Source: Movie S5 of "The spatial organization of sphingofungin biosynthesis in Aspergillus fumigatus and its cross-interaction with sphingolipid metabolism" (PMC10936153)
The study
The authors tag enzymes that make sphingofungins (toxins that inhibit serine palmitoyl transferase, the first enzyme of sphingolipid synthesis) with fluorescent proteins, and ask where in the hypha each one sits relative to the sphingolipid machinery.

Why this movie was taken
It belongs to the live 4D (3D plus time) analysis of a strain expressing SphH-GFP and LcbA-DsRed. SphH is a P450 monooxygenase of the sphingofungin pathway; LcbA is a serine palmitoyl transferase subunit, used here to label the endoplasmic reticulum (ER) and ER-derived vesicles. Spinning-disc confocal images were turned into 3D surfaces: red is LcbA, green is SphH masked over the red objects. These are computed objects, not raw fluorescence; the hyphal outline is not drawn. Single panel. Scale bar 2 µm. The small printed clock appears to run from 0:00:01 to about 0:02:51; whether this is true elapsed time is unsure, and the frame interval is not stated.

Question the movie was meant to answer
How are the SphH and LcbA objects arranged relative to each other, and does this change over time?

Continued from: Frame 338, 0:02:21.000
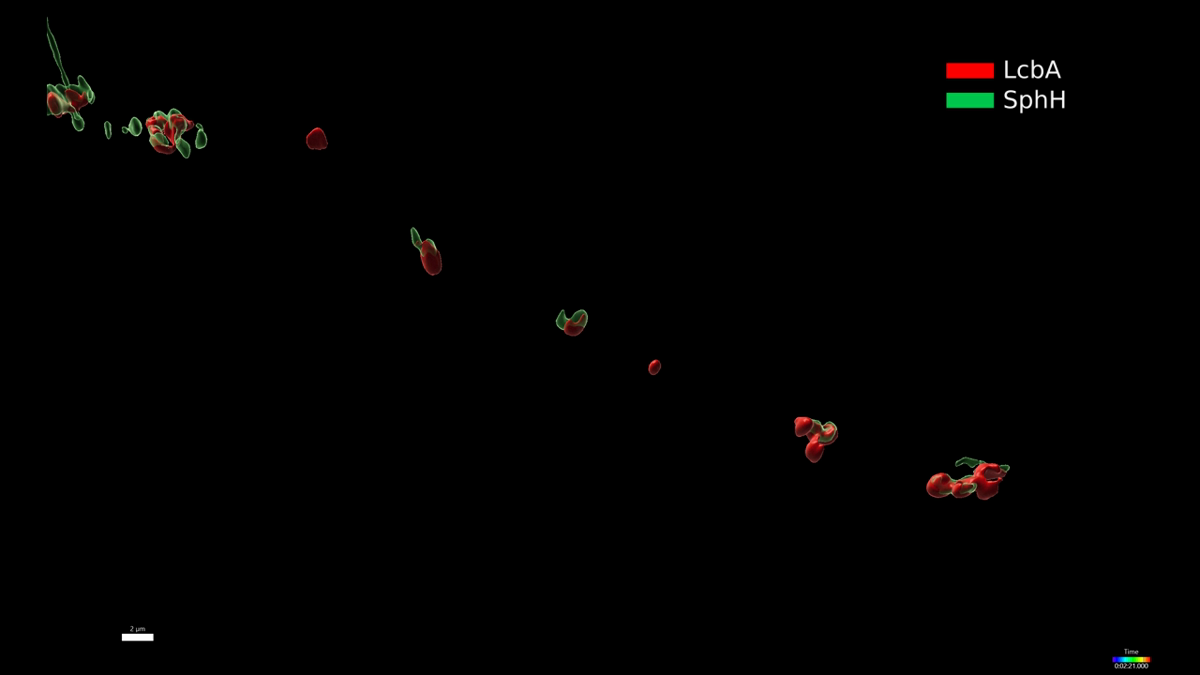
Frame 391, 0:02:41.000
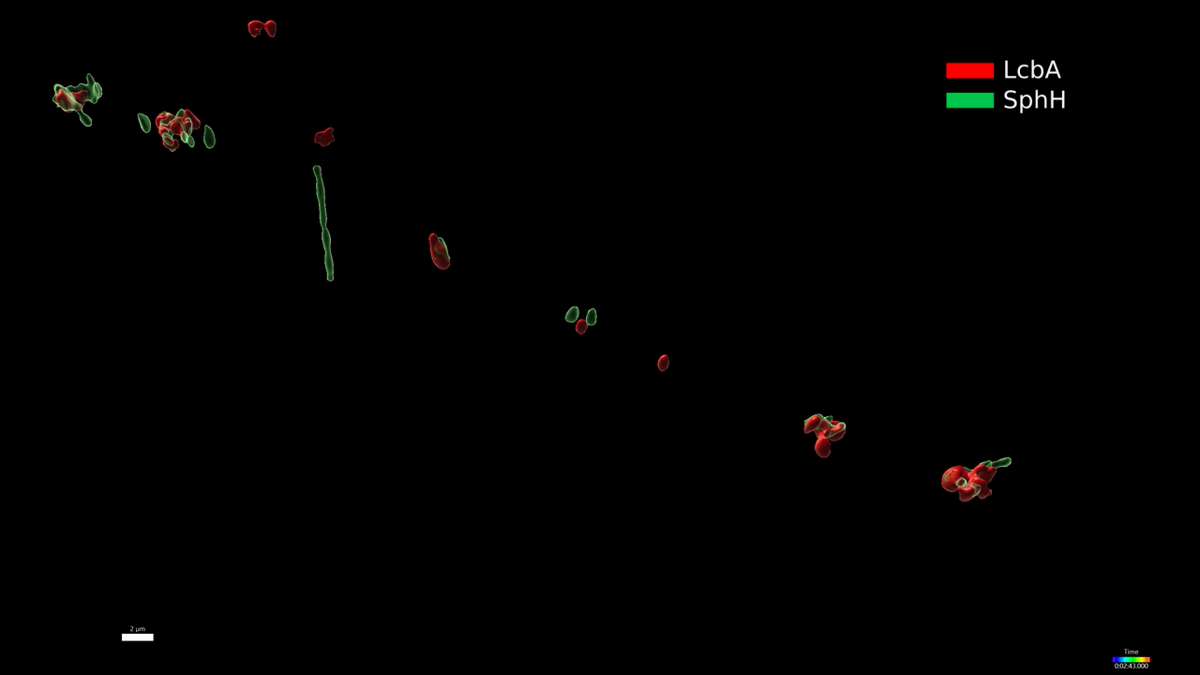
The triple ER-like body parts once more, then contracts into a compact cluster. Five views in, its lone LcbA lobe leaves the middle lobe, with SphH on the side facing the gap. It rejoins about five views later, again fitting a thin neck near threshold. Over the second half of the interval, LcbA shortens from about 5 to 3.5 µm as the lone lobe closes on a nearly stationary outer lobe. Unlike the shear in my last note, this builds over several views while the compact neighbour keeps its shape, so local folding or cytoskeletal pulling is more likely, though the body could be turning end-on. SphH ends around a small central opening and as a short outward projection.

Mid-hypha overlap is small and unsteady: the elongated cluster's SphH projection comes and goes and is absent at the end, the small LcbA body stays bare of SphH, and the hollow cluster's SphH cup ends as two pieces flanking a smaller LcbA body, though that split is recent. The long SphH strand returns unmoved while most clusters drift roughly 0.6 µm, further favouring artefact.

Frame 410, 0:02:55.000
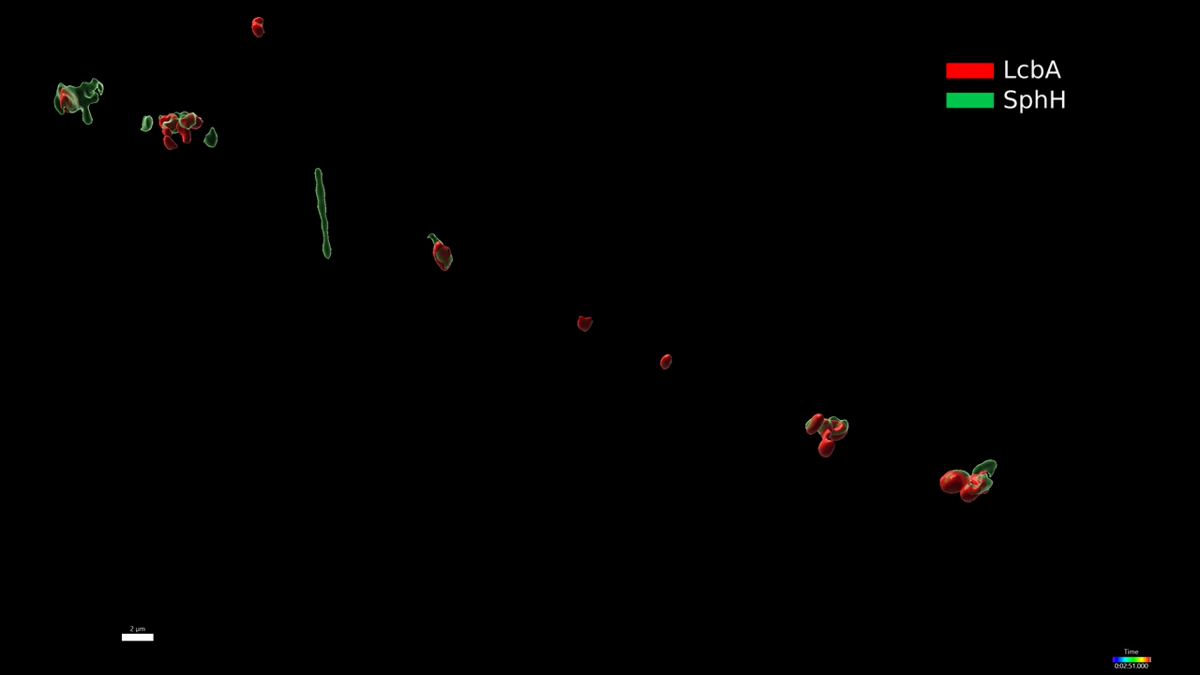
The triple ER-like body alters its outer side, where the two enzymes' visible overlap changes most. Its SphH-edged opening closes and its SphH projection almost disappears, leaving an arm marked mainly by LcbA. SphH then returns at the arm's tip and, over the last few views, becomes a broad fold there as LcbA recedes. Midway, the large lone lobe reads as SphH alone for a single view, then as LcbA again in nearly the same outline. Both exchanges fit membrane containing both enzymes, with signal near threshold or one surface hiding the other, better than rapid protein replacement.

Mid-hypha, the hollow cluster's split SphH cup rejoins, shrinks and vanishes, so the split in my last note was not lasting. The LcbA body above the long SphH strand disappears midway and does not return. The strand shortens by nearly 2 µm in the last view only, on an unchanged line, as an artefact near threshold would.

The compact neighbour keeps its lobes and partial SphH edging. To the end, then, ER-like clusters outlast the pattern of SphH overlap seen on them.

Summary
Serine palmitoyl transferase, marked by its LcbA subunit, begins sphingolipid synthesis in the ER, and SphH helps make toxins that inhibit it. Throughout, LcbA labels ER-like clusters, initially about 6–13 µm apart, with changing SphH caps, tubules and sheets. The terminal cluster splits by 0:17, rejoins around 0:29–0:36, loops by 0:47, and disappears by 2:15. The triple body divides by 0:55, repeatedly rejoins and parts, and contracts by 2:43, whereas its compact neighbour is far steadier. Visible LcbA shrinks steadily to about a fifth of its starting area. SphH falls at first, more than doubles between 0:11 and 0:47, then also shrinks to about a fifth. Redistribution, bleaching, thresholding and movement out of the volume could all contribute.

One printed second is one view. A companion movie of the same tagged pair has about 61 s between views and nearly as many of them, so each second here probably stands for about a minute. Most clusters move about 9–13 µm, including roughly 9 µm sideways to the hyphal axis, which whole-hypha or stage motion explains better than streaming. The straight SphH strands never share this motion, reappear on identical lines, and look parallel in depth; they are almost certainly imaging artefacts. Abrupt stretching at 2:20–2:21 is probably shear within a stack.

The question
The movie answers partly. SphH and LcbA objects overlap partially and adjoin one another: SphH wraps or caps many LcbA clusters, but SphH-only pieces and LcbA bodies with little visible SphH also occur (0:01, 0:17, 0:47). The arrangement changes. The terminal cluster gains and loses overlap (0:17–1:40), and by 2:51 two mid-hypha LcbA bodies carry no visible SphH while the triple body and compact neighbour still do. The larger clusters therefore outlast their overlap patterns. Rates and true extent remain uncertain, because many switches last one view and fit thresholding, LcbA surfaces can hide SphH (0:21, 0:45, 2:46), and the clock is probably a placeholder. Surface contact shows neither binding nor inhibition.

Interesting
First, SphH sometimes spans gaps between the triple body's lobes (1:18, 1:40, 2:02). ER necks poor in LcbA could keep the lobes connected. Confidence is moderate to low. Raw two-channel intensities, a luminal ER marker and photobleaching of one lobe would test continuity.

Second, the terminal cluster keeps a compact LcbA body beside SphH-rich membrane (0:36–0:47). Distinct ER domains could place toxin synthesis beside, rather than within, its target's membrane. In Fusarium, P450s of another toxin pathway gather in reorganised perinuclear ER (PMC5347122), so specialised ER for toxin synthesis has a precedent. Confidence is low to moderate. Super-resolution imaging with swapped tags and a third ER marker would test this, and single-label strains would measure bleed-through.

Third, mid-hypha SphH surfaces expand while LcbA surfaces shrink (0:11–0:47), as SphH rings form around formerly LcbA-rich clusters. Uniform bleaching cannot enlarge SphH, so the two enzymes' abundance or distribution may shift relative to each other. Confidence is low, because surface area depends on threshold and focus. Background-corrected raw intensities per cluster, in strains with swapped tags and with lower light doses, would test it.

